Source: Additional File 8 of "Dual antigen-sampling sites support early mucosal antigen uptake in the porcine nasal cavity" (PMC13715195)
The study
The authors give piglets the model protein ovalbumin through the nose and examine which epithelial and immune cells take it up. They also grow primary nasal epithelial cells from the septum and turbinates of 30-day-old pigs on collagen IV-coated Transwell inserts (0.4 µm pores). Once confluent, the apical medium is removed and the cells differentiate at an air-liquid interface for more than 21 days (ALI-NECs); these cultures are used for uptake and transport tests.

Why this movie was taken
It is part of the basic description of the ALI-NECs, alongside stains for junctions and cell types. It is a single panel that appears to be transmitted light, with no fluorescent marker and no drug or antigen treatment mentioned. The file has 94 frames of 720 by 480 pixels. Frame interval, magnification, culture day and scale are not stated, and no clock or scale bar is seen in the frames supplied. How the sample was mounted is not stated.

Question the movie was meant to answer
What activity, if any, do the living cells of the differentiated culture show, and where in the field?

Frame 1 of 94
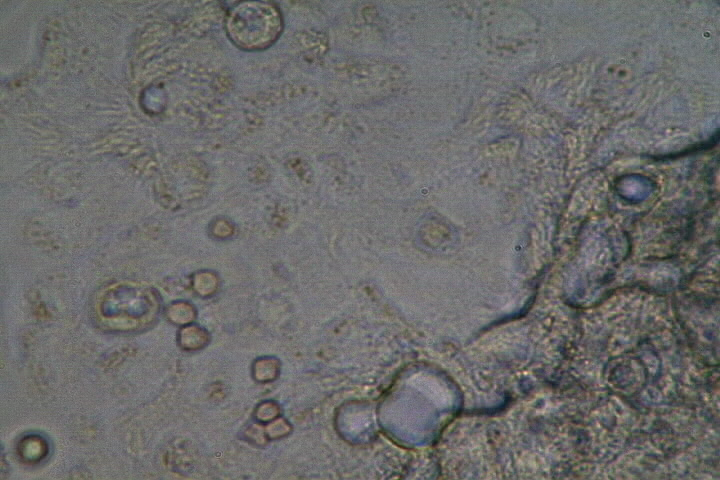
Porcine nasal epithelium rebuilt at an air-liquid interface normally contains basal progenitors, secretory cells that make mucus, and ciliated cells. In airway epithelia generally, each ciliated cell carries many motile cilia on its apical face. Axonemal dynein, powered by ATP, slides the microtubule doublets to bend each cilium, and coordinated strokes move mucus and whatever it has trapped. That clearance competes with antigen uptake, so working cilia would show that these cultures reproduce a barrier ovalbumin must pass in the nose. The movie tests whether the living cells show such activity; nothing has been added to provoke it.

Here the tissue appears as a thick, granular cell mass with a folded, irregular margin, next to a thinner area with scattered rounded cells or cell remnants. Fine, hair-like striations fringe parts of the margin and form wispy tufts away from it. They are probably cilia, some seen at a tilt or from above, but mucus strands or matrix fibres could look similar. Smooth, clear globules at and within the mass may be mucus, fluid-filled spaces or membrane blebs from stressed cells; the small, angular bodies are unidentified. A single frame cannot show beating. Rhythmic bending of the striations while the cell bodies stay still would identify motile cilia; drift of everything together would not.

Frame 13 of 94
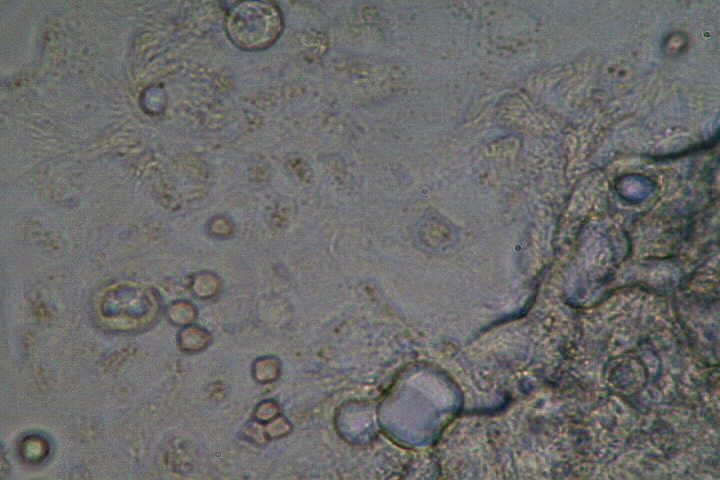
The hair-like tufts beside the folded margin are probably beating cilia. Their striations bend and regroup from frame to frame, and one tuft now shows separate, comb-like strands, while the globules and the cell mass beside them hold position. This local movement makes static matrix fibres less likely and argues against drift of the whole sample. Mucus strands stirred by moving fluid remain possible, because no repeated stroke and recovery can be followed yet. If these are cilia, dynein is still driving them without any added stimulus.

A small round body, perhaps a shed cell or debris, enters past the far side of the tufts and travels steadily inward over several frames, while most rounded and angular bodies stay put, probably attached or settled. Its path reports local fluid movement. Ciliary strokes could drive it, but with a single tracer, convection or pressure-driven flow would look the same. The mass itself shows no clear shape change.

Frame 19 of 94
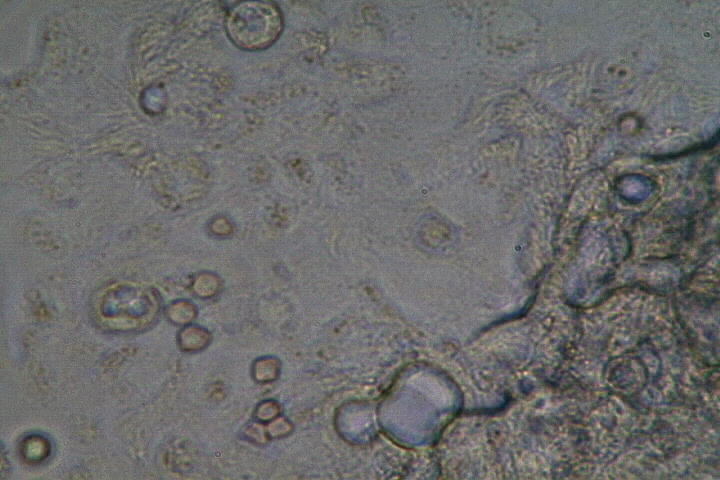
Fluid beside the folded margin is still moving, and its flow is uneven in a way that fits local pumping by cilia. The drifting round body crosses the outer tufts toward the cell mass. It covers more ground per frame over the striations, then slows just short of the margin, so "steady" in my earlier note does not hold here. Whole-dish convection should carry a particle more evenly, whereas cilia move fluid fastest close to their tips. The slowing may reflect drag near the tissue or flow turning along it. The body also looks stretched midway and ring-like again at the end, so it is probably tumbling, changing depth or blurred by its own speed.

The tuft striations keep changing in sharpness, and the comb-like strands are less distinct now, but no stroke cycle can be followed; airway cilia generally beat several times a second, so these frames may undersample them. The globules, angular bodies and mass stay in place, which again argues against bulk drift. One tracer still cannot prove that cilia drive the flow.

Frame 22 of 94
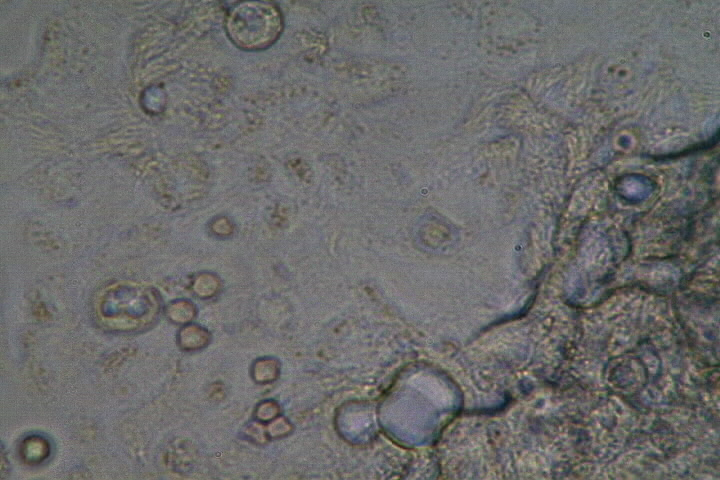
Fluid next to the margin is still carrying the round body, but only slowly: it creeps toward the clear globule embedded in the edge of the mass, with its smallest step in the last frame. Its centre turns from bright to dark with a pale rim. A small refractile body inverts this way as it moves through focus, so it is probably rising or sinking as well as drifting, although rolling of an uneven body could look similar. Flow with a vertical component would fit fluid turning where ciliary pumping meets the tissue; settling or drag near the surface would also slow and sink it.

The striated tufts continue to shift subtly, with the strands of the tuft facing the open area most distinct in the third of these four frames, but no complete stroke is resolved. The mass, globules and angular bodies hold position. Ciliary beating therefore remains the likeliest source of local movement, without new proof.

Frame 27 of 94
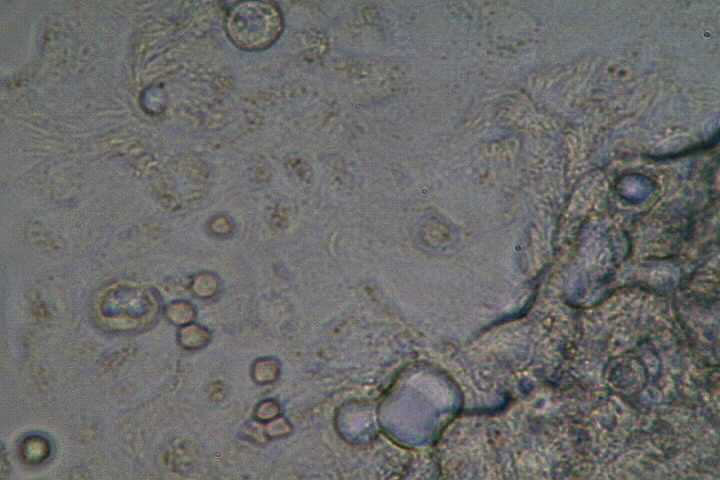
Fluid near the margin is carrying the round body up to the tissue edge while it also leaves the focal plane. Over these frames it creeps about half its own width toward the margin, its dark centre fades and its rim broadens and blurs, until only a faint disc overlaps the edge beside the embedded globule. Rolling would not explain this progressive loss of contrast, so the change in depth suspected earlier is now the better reading. Bursting or dissolving is less likely, since no fragments appear. Whether it rises or sinks cannot be told: flow turning at the tissue could carry it either way, and settling alone could take it down. Near the opposite side of the mass, another out-of-focus body slides along the edge of the field, so movement of loose bodies is not limited to one tracer.

The comb-like tuft and its neighbours still change in strand sharpness, as undersampled ciliary beating would, but no stroke cycle is resolved. The cell mass, globules and angular bodies stay essentially in place and equally sharp, which rules out a shift in focus of the whole field.

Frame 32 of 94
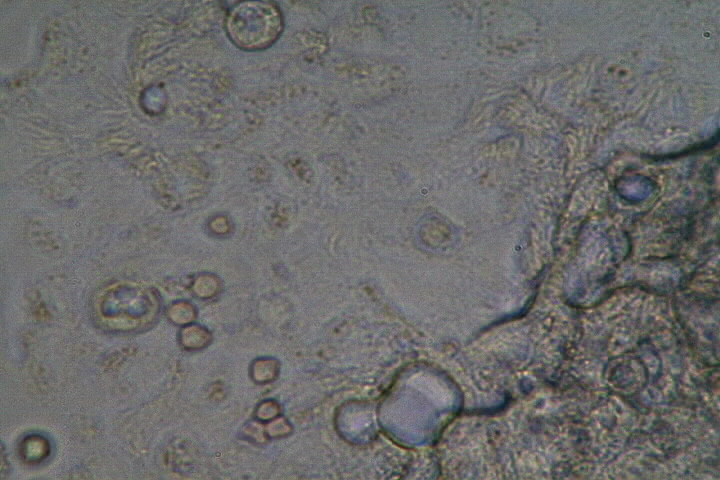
The round body has reached the tissue edge and is beginning to pass across it, slowly and out of focus. Its faint disc moves from the margin onto the near side of the embedded globule, so that by the last frames its blurred rim overlaps the globule's dark outline. It advances only about a quarter of its width over these frames, much less than it covered above the tufts. Slow flow close to the tissue or drag from mucus could each explain this; it has not visibly stuck. Another out-of-focus body at the opposite side of the mass continues along the edge of the field and leaves it. Loose bodies are therefore drifting in two places, although two tracers cannot show what drives the fluid.

The comb-like tuft keeps separate strands at first, but they merge into a less distinct patch by the end, while the neighbouring margin stays equally sharp. This local change again fits dynein-driven ciliary bending sampled too sparsely to show a stroke. The mass, globules and settled bodies remain essentially in place.

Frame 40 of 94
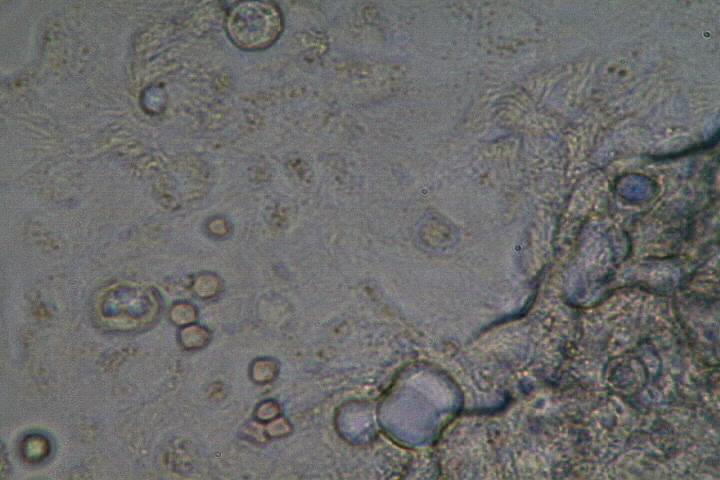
The round body is now drifting across the cell mass, passing over or under the oval globule enclosed in its pocket. The globule's bright oblique band fades step by step until it looks evenly dark, while the pocket wall and neighbouring cells stay put. The body's blurred disc crosses the globule over the same frames and lies centred on it at the end, so overlapping light accounts for the change; the globule itself need not turn or change depth. The body covers about two thirds of its own width here, so fluid, or a moving mucus layer, is still carrying it past the tissue edge. Cilia could drive this slow passage, but so could convection, and its depth relative to the cells is unknown.

The outer tuft's strands become combed into a clearer arched fan, which keeps its general form while individual strands go on shifting from frame to frame. Their bases and the adjoining cells stay put, as expected of anchored cilia bending in place, though no stroke is resolved. Most settled bodies hold position, with only slight jostling among the small angular ones.

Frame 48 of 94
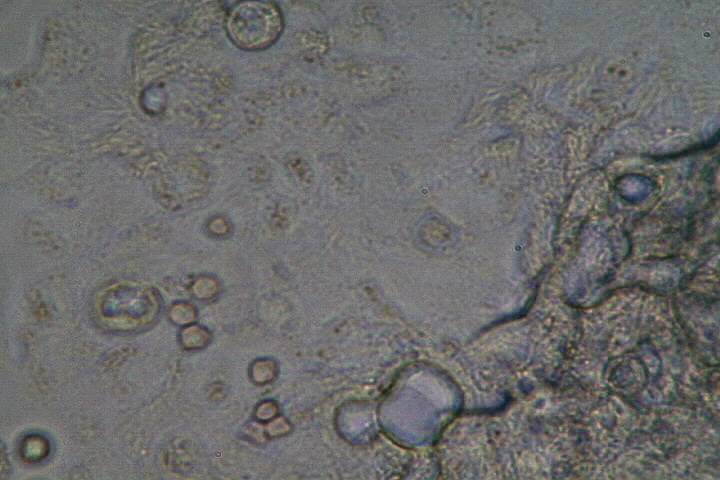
The drifting round body moves off the oval globule and deeper across the cell mass. The globule, evenly dark at the start, regains its bright centre as the blurred disc leaves its far side, and its outline returns toward that seen before the disc arrived. This recovery in step with the passing body shows that the globule was overlain rather than spinning, so nothing here points to cilia lining its pocket. The body covers nearly its own width in this interval, at a pace similar to before. Continued drift past the margin means that fluid or mucus is moving along the tissue, and that the body has not been captured at the edge.

Outside the mass, the arched fan loosens and its strands splay outward, so that pattern was temporary. The striations among the scattered cells also regroup, while the rounded and angular bodies nearby stay almost still. Local bending in separate patches fits several ciliated cells working independently, although no stroke cycle is resolved.

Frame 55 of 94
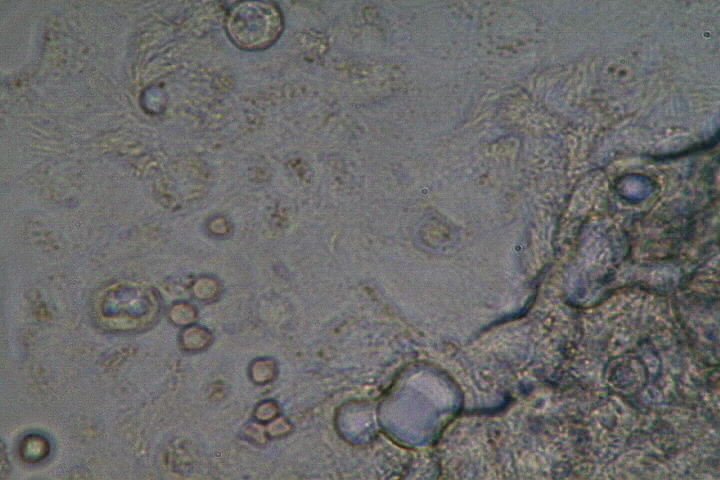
The round body keeps drifting across the cell mass, now over or under the cells beyond the oval globule's pocket. It is so far out of focus that it shows only as a faint, broad mottling of the cells behind or in front of it, yet it travels almost its own width farther from the tufts. Slow, sustained movement in one general direction fits fluid or mucus sliding along the tissue. Ciliary pumping remains a plausible driver, and residual flow in the dish is the main alternative. The oval globule keeps its bright centre and pointed outline once the body's blurred edge has cleared it.

The tufts along the margin and among the scattered cells stay rooted in the same places and keep their general direction, while individual strands go on blurring and separating. These changes are as large as in earlier intervals and exceed the flicker of fixed cells and globules, so the strands have not come to rest. Cilia anchored to cells would behave this way, though no stroke can be followed. The cell mass, globules and settled bodies essentially hold position.

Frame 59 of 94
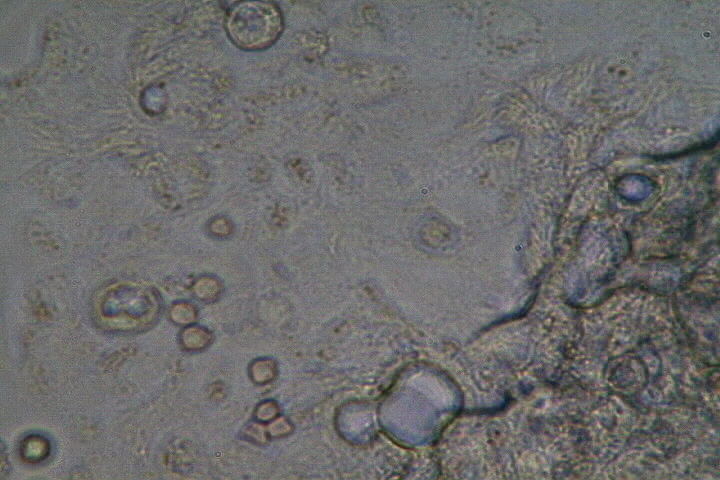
The tufts beside the folded margin probably remain ciliary and are as active as before. Strands at the crest of the outer tuft blur and then separate into a clearer arched comb by the last frame, while their bases and the adjoining cells stay put. The strands change more between successive frames than fixed cells and globules do, but no stroke and recovery can be followed. With the frame interval unknown, fast beating sampled sparsely and slow bending fit equally well; in mouse trachea, cilia beat more slowly when cooled (PMC4199259), though the temperature here is not stated. Stationary strands stirred by residual flow also remain possible.

The round body continues across the cell mass, covering about a third of its width as a blurred disc just short of an elongated globule. No other loose body is seen crossing the tufts, so local transport there cannot be judged, but something is still moving along the tissue beyond them. The oval globule, cell mass and settled bodies do not visibly change.

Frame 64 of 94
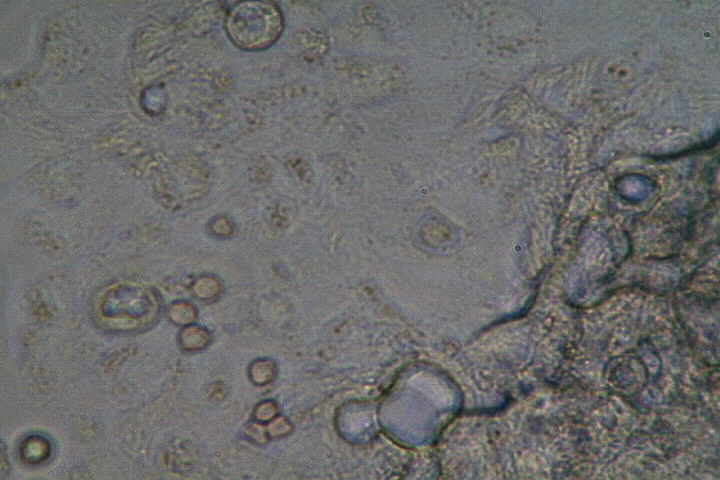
The outer tuft beside the folded margin is probably still bending as a group of cilia. Its rounded, arched comb loosens over the first few frames into a more peaked tuft whose strands lean toward the open area. The tuft's base and the adjoining cells stay in place, so the strands bend locally rather than being carried along. The arch does not re-form here, so no stroke and recovery is shown, and mucus strands stirred by fluid could lean in the same way. Striations near the small rounded cell in the open area also shift, slightly more than in earlier intervals, while that cell stays put; a separate ciliated patch would do this.

The round body drifts about three quarters of its width farther across the mass, passing over or under the elongated globule, whose contrast is disturbed as the blurred disc crosses it. Its continued passage shows that movement along the tissue persists, without showing whether these tufts drive it. The oval globule keeps its bright centre and does not turn.

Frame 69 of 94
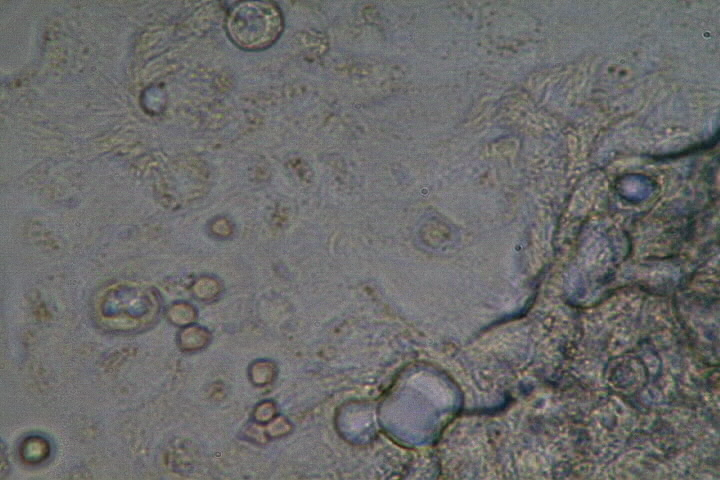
The presumed ciliary tufts keep rearranging in place. In the outer tuft beside the folded margin, strands that were partly merged separate into clearer, curved combs by the last frame, and the small patch between it and the cell mass also regains separate strands, while the adjoining cells stay put. Fixed cells and globules do not sharpen over the same frames, so a general gain in image quality does not explain this. Cilia bending independently on anchored cells could, but no stroke and recovery can be followed, and stirred mucus strands remain possible.

The round body leaves the elongated globule and moves on over or under the granular cells beyond it, covering most of its own width. It has not been halted by mucus or the cell surface. A slow current along the tissue is the simplest reading, with cilia as one possible driver. The oval globule, cell mass and settled bodies hold position.

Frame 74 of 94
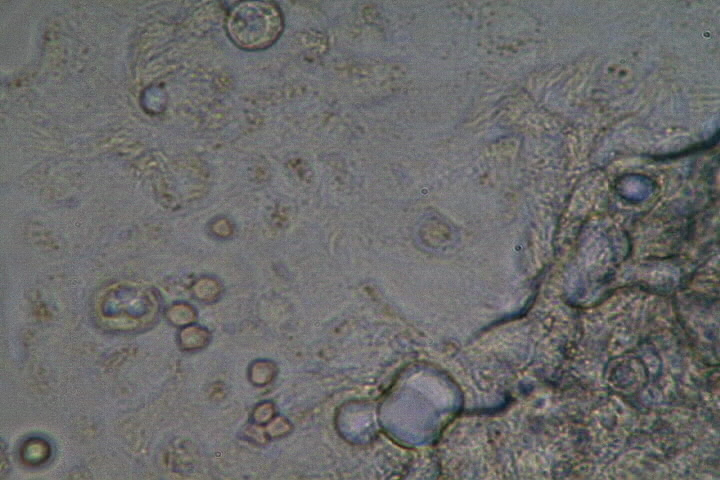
The presumed ciliary tufts remain active without changing their arrangement. Strands in the outer tuft beside the folded margin shift in spacing and lean, while their base and the adjoining cells stay put. The fringe along the margin and the striations among the scattered cells also keep changing more than fixed structures do, to about the same degree as in earlier intervals. Slow ciliary bending and fast beating sampled sparsely could both look this way, so these frames do not separate dynein-driven strokes from mucus strands stirred by fluid.

The round body drifts on over or under the granular interior of the mass, covering nearly half its width. Its blurred disc keeps about the same size, so it is probably travelling at a fairly constant depth along the tissue. The oval globule does not visibly change.

A tiny ring beside the margin fringe never moves, but it resembles other fixed specks and may be dust in the optics, so its stillness does not show that the fluid there is still. The cell mass and settled bodies hold position.

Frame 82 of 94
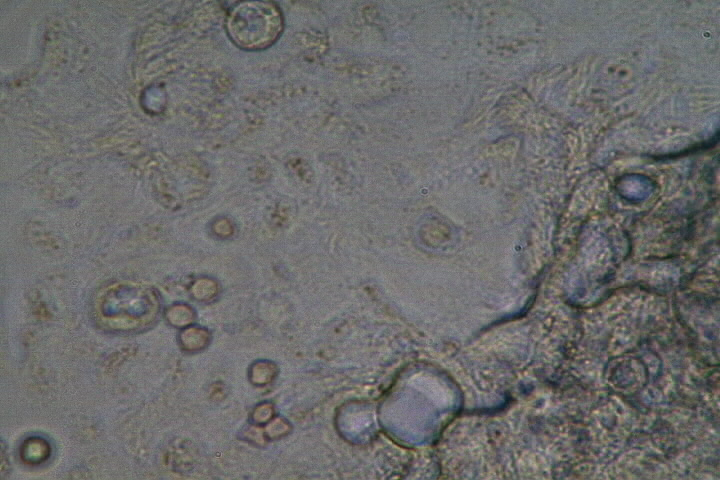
A loose body is still being carried along the tissue. The round body's blurred disc crosses the granular interior of the cell mass, covering about its own width and curving gradually away from the open area. Its sustained, slow passage fits a current near the epithelial surface, or a mucus layer sliding over it. Coordinated cilia could maintain such movement, but so could convection, and no beating cilia are resolved under or over its path. The oval globule in its pocket, which the body crossed earlier, keeps its outline and bright centre and shows no turning.

The presumed ciliary tufts beside the margin keep their roots and overall lean, while their strands go on changing more than fixed structures do, at the level seen throughout. Dynein-driven beating is therefore still the likely cause of local movement, though not proven. The small angular bodies rock barely, if at all, and the globules and cell mass hold position.

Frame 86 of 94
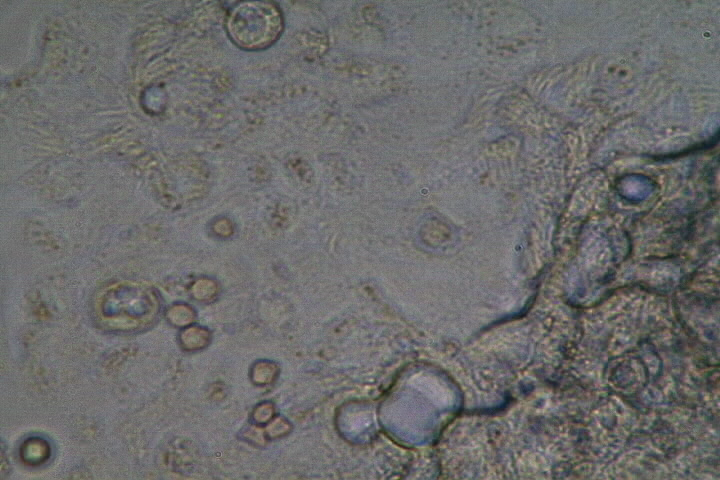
The presumed cilia briefly become better aligned. In the small patch between the outer tuft and the cell mass, strands that were partly merged appear as more separate, parallel combs within a few frames, while the adjoining cells stay put. Fixed structures do not sharpen over the same frames, so this is a local change in the strands. Cilia on neighbouring cells leaning into a new alignment could look like this, but no stroke and recovery can be followed, and mucus strands stirred by fluid remain possible.

The round body moves another half of its width across the granular interior of the mass, still well out of focus. Its continuing drift shows movement along the tissue, though it is now far from the tufts and cannot test whether they drive it. The oval globule, cell mass and settled bodies essentially hold position.

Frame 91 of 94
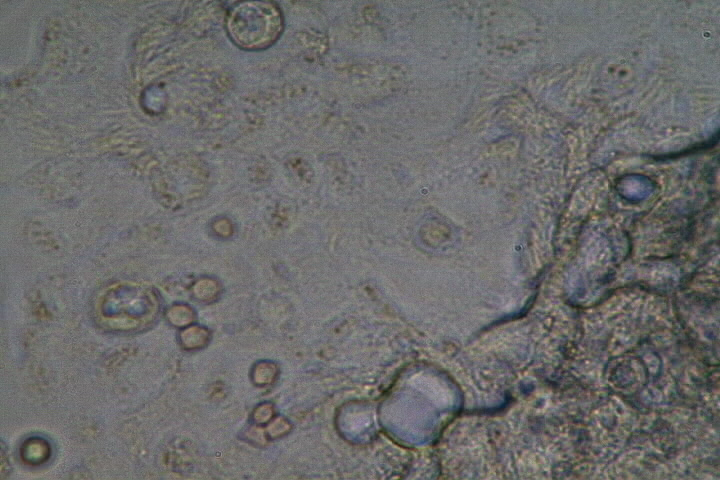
The presumed cilia have lost the comb-like order they showed at the end of the last interval. In the small patch between the outer tuft and the cell mass, the separate parallel strands merge into a smoother patch by the third of these frames and stay that way. The outer tuft's strands regroup into a looser peak, while their bases and the adjoining cells stay put. Anchored cilia bending one way and then another would gain and lose order like this, and fixed structures stay equally sharp, so uneven image quality is a weaker explanation. However, no stroke and recovery is resolved, and stirred mucus strands could look similar.

The round body creeps on across the granular interior, covering a little over a third of its width, somewhat more slowly than before. Flow may weaken farther into the mass, but its blurred outline makes the speed uncertain. The oval globule, cell mass and settled bodies hold position.

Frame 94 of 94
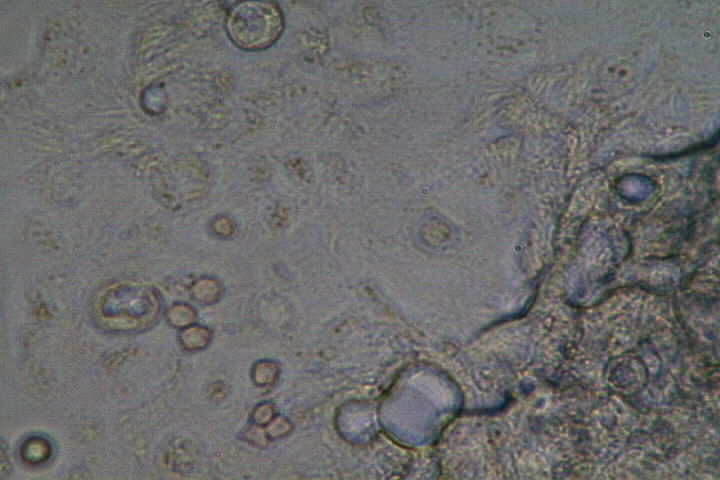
The presumed cilia regain some of their comb-like order as the movie ends. The small patch between the outer tuft and the cell mass, smooth at the start, shows separate, fanned strands again by the last frame, so the merging in my last note was temporary. The outer tuft's strands also spread a little, while the adjoining cells stay put and fixed structures keep the same sharpness. Losing and regaining order in place fits anchored cilia bending back and forth.

The round body is still moving, about a quarter of its width farther into the granular interior, at the end of a long drift from the open area, past the tufts and across the mass. The oval globule, cell mass and settled bodies do not visibly change.

Across the movie, strand movement is confined mainly to the striated tufts at the margin and among the scattered cells, and it does not fade. Dynein-driven beating remains the likeliest cause, and the round body's faster passage over the tufts fits local pumping. Its slow, continuing drift shows sustained movement along the tissue, but one well-tracked body cannot show that cilia drive it, and no stroke cycle or beat frequency was resolved. Effective mucociliary clearance is therefore suggested rather than shown.

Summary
In airway epithelium generally, dynein bends cilia on anchored cells, and their coordinated strokes move mucus and trapped particles. This porcine nasal culture shows a folded cell mass beside a thinner area, with hair-like tufts, probably cilia, in both. Times are frame numbers because the interval is unknown. Throughout frames 1 to 94, tuft strands bent and regrouped in place, changing roughly 1.4 to 2 times as much between frames as fixed structures, without fading. Order came and went: fanned by 40, splayed by 48, peaked by 64, merged by 91 and separate again by 94. A small round body entered around frames 4 to 5, crossed the outer tufts by 19 at up to more than half its width per frame, and slowed at the margin by 22. It then left focus but kept drifting across the cell mass at about a tenth of its width per frame until the end. Around frames 32 to 48 it passed over or under an oval globule, briefly darkening it; the globule itself did not turn. A second blurred body moved along the edge of the field over the mass around frames 20 to 31. The cell mass kept its shape.

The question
The movie answers this partly. The culture shows local movement, with no stimulus mentioned, mainly in the striated tufts along the folded margin and among the scattered cells. It continues in every interval; frames 1–13, 40–48 and 82–94 show it best. Ciliary beating is the likeliest cause, though stirred mucus strands could contribute. Transport is shown chiefly by one body, which moved faster over the tufts (frames 13–19) and then slowly across the mass (27–94). Ciliary pumping is plausible but unproven, since convection could also carry it. No stroke and recovery or beat frequency is resolved, and ciliary identity rests on appearance and local movement alone.

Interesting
1. The drifting body raced over the tufts, slowed at the margin, then crossed about seven of its own widths of tissue without being captured. In human nasal samples, beads move fastest close to beating cilia (PMC5510807), so the fast stretch may mark active pumping and the slow one a weaker surface current. The path is clear, its driver uncertain. Track fluorescent beads with and without ciliary arrest.

2. Tufts seem to differ in tempo: the small patch beside the mass loses its pattern within one or two frames, while the outer tuft keeps part of it for several. Cells may beat at different rates, or some strands may be mucus. Confidence is low to moderate. High-speed imaging followed by acetylated tubulin and mucin staining would separate them.

3. Some small angular bodies shifted by up to about an eighth of their width, some partly returning, while larger rounded cells stayed fixed. Loosely tethered bodies may be reporting weak fluid movement, although thermal motion is possible. Confidence is low to moderate. Track them before and after dynein inhibition, with fixed samples as controls, and stain them to identify them.

